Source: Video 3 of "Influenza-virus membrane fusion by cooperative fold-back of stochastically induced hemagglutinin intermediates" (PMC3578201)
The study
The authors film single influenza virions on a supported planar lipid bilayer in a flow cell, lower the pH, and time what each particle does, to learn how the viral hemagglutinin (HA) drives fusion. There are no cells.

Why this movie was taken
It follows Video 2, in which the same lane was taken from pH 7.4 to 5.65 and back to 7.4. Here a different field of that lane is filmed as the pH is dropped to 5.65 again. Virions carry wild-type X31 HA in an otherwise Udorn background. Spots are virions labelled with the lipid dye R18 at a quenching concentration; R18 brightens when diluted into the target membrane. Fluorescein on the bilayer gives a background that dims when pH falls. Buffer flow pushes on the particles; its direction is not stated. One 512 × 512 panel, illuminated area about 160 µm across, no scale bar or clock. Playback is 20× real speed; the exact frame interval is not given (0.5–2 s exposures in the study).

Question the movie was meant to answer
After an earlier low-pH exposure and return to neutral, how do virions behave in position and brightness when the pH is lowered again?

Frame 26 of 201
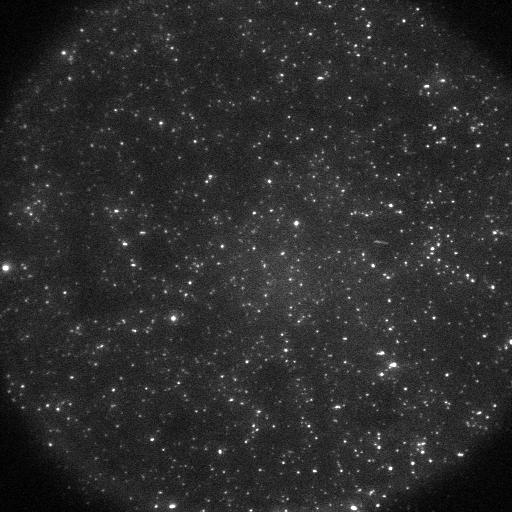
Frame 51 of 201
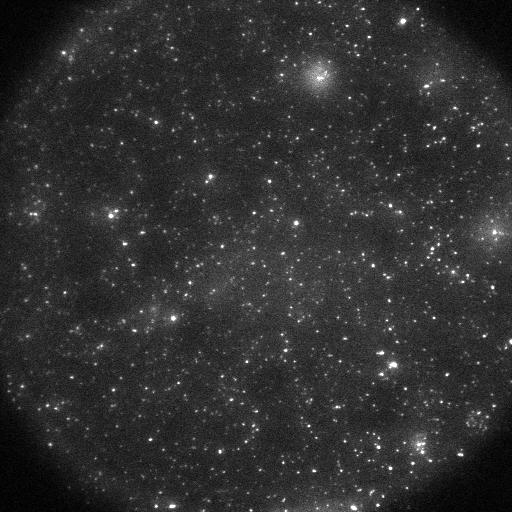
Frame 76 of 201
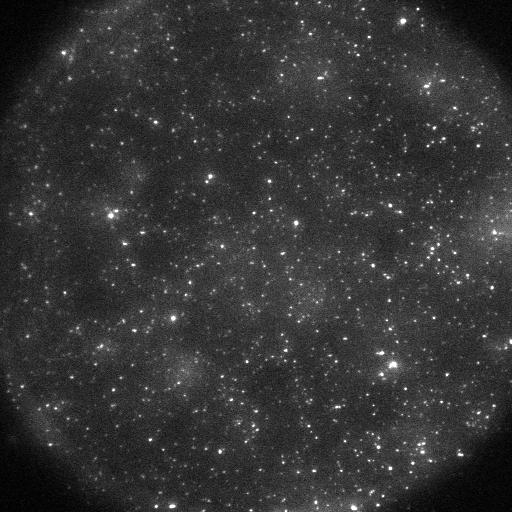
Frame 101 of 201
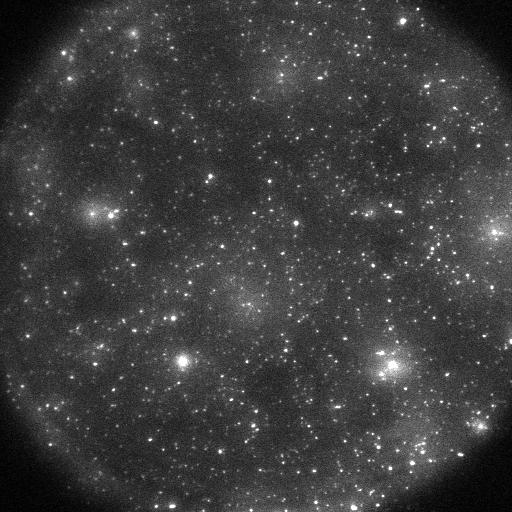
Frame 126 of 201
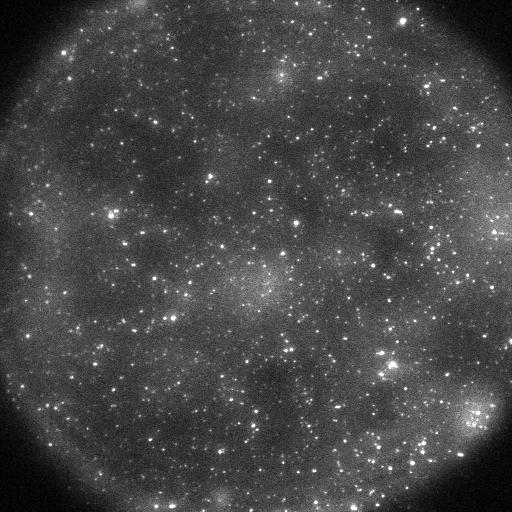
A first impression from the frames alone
Hemifusion still shows a long lag and rise in virions already primed once. Fluorescein dims at frames 9–12 and one virion bursts at once. Only a handful more follow by frame 51, and the rate reaches its plateau of about 12–19 bursts per 25 frames after about frame 76. If survivors kept nearly complete sets of inserted neighbouring HAs, many should fire quickly. The lag suggests that most still had several HAs to recruit, that inserted HAs had lost part of their progress, or that the quickest virions were used up in the first exposure.

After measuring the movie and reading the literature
Re-acidified flu virions wait again before fusing
In the one field filmed, influenza particles from a flow lane that had already had almost two minutes of acid and then a neutral rest did not start merging with the membrane at once when acid returned (5 bursts in the first 40 seconds, against 52 in the last 40 seconds of the first acid pulse in another field), which suggests, but does not prove, that earlier progress towards merger was mostly lost.

The source paper pictures influenza hemifusion as a waiting game. Single hemagglutinins (HAs) insert irreversibly at random; a few anywhere in the contact patch stop the virion, and three or four neighbours merge the membranes. Video 3 bears on this: its lane had already had an acid pulse and a neutral rest.

What could not be tested comes first. No virion was followed through both pulses, there is one second-exposure movie, and flow differs: it was off during most of Video 2's surge. Flow-matched counts are too few to decide (3 bursts just before the stop, 1 in Video 3's first ten frames).

The reader's pattern is real. Fluorescein falls within about three frames. Bursts per 20 frames from frame 11 are 5, 18, 17, 21, 35, 29, 33, 35 and 27, more than twice the reader's counts. The quiet start is not blindness: 41 of 42 pasted bursts were found, though 29 of 42 at half brightness. One-step waiting is rejected at all thresholds, with a fitted step number of about 2 to 3.5. A spot already stood at 183 of 227 burst sites, against 31% by chance.

A lag alone is ordinary. The comparison is what matters. Video 2 ended its pulse with 52 bursts in 20 frames; Video 3 opened with 5, as did naive Video 2. The ratio is 0.10 (0.03-0.24 from counting error). If inserted HAs were kept, the same survivors should resume at least at the rate at which they paused; exhaustion of fast virions cannot lower that. A simplified version of the paper's scheme predicts 1.4-1.5 for kept progress and 0.05-0.11 for lost progress. Fitted to Video 3's whole curve, kept progress fails, inactivated HAs fit best, and full reset ranges from fair to poor. Against this, gamma fits at two of three thresholds allow a head start of about 20 frames.

Two facts soften the field-and-flow problem. Video 3 starts at nearly Video 2's final background, so dye had been released there. The paper's constant-flow histogram at this pH peaks at about 60-110 s, so kept progress should have shown early under flow.

Loss of progress is thus favoured, at about even odds. Its cause is untested. The paper reports that arrest persists and prearrested virions still hemifuse; the figures viewed do not plot this exposure. Unproductive HAs are known, reversible HA states too; Leikina 2002, the likely precedent, could not be opened.

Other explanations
1. Field or flow difference: about 25-30%. For: flow off during Video 2's surge; flow-matched counts (3 against 1 and 5) show no drop that can be tested. Against: the paper's constant-flow pH 5.65 histogram (n=70) peaks at about 60-110 s after arrest, so retained progress should give a fast start under flow too.
2. Quickest virions used up, as sole cause: about 5%. Depletion cannot put survivors below the rate at which those survivors paused.
3. Progress kept, but several HAs still to recruit: about 10%. Whole-curve fits at low thresholds allow part of it; the patch model gives a kept share of at most 10%.
4. Slow pH change: under 3%. Fluorescein falls in about 3 frames; pH at the contact patch was not measured.
5. Still-mobile or newly arrived virions: about 5%. 91% of the 22 events in frames 12-50 and 87% of the 52 in 51-100 had a spot at the site before the drop, but 31% is expected by chance.
6. Light-driven onset in a newly lit field: about 5%. Not excluded; weakened by dye already present in a field not filmed before.
7. Missed early bursts: under 3%. Paste-in recall 41 of 42 and 39 of 42; it falls to 29 of 42 at half brightness.

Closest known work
Nearest opened: PMC4755761 (Ivanovic and Harrison 2015). Same: many HAs are unproductive or irreversibly inactivated, which lengthens lags. Different: no acid-neutral-acid timing in the passages read.
PMC3578201 (source, opened): naive lags, irreversible arrest, hemifusion after reneutralization; no second-exposure kinetics found.
PMC8718792 (review, opened): cites Leikina 2002 and Das 2018 for reversible HA states.
PMC131056 (Leikina 2002): tried, not in the open collection. Probably the closest precedent by its title, so novelty is judged without it.
PMC3407899 (review, opened): nothing relevant in the passages found.
PMC9388137 (abstract opening only): reversible changes in uncleaved HA0.
Left as new: only the count of hemifusion timing in a second acid exposure.

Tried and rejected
A simple blob-difference detector was swamped by moving particles. A median-filtered cloud detector alone gave as many negative as positive peaks at low thresholds. Two scripts printed nothing, probably out of time. Frame interval from dye-cloud spread was too noisy. The gamma head-start fit is threshold-dependent (1, 17, 24 frames). The flow-matched comparison is too sparse. Full reset with 65% unproductive HAs fits Video 3 poorly (G 52 and 26).

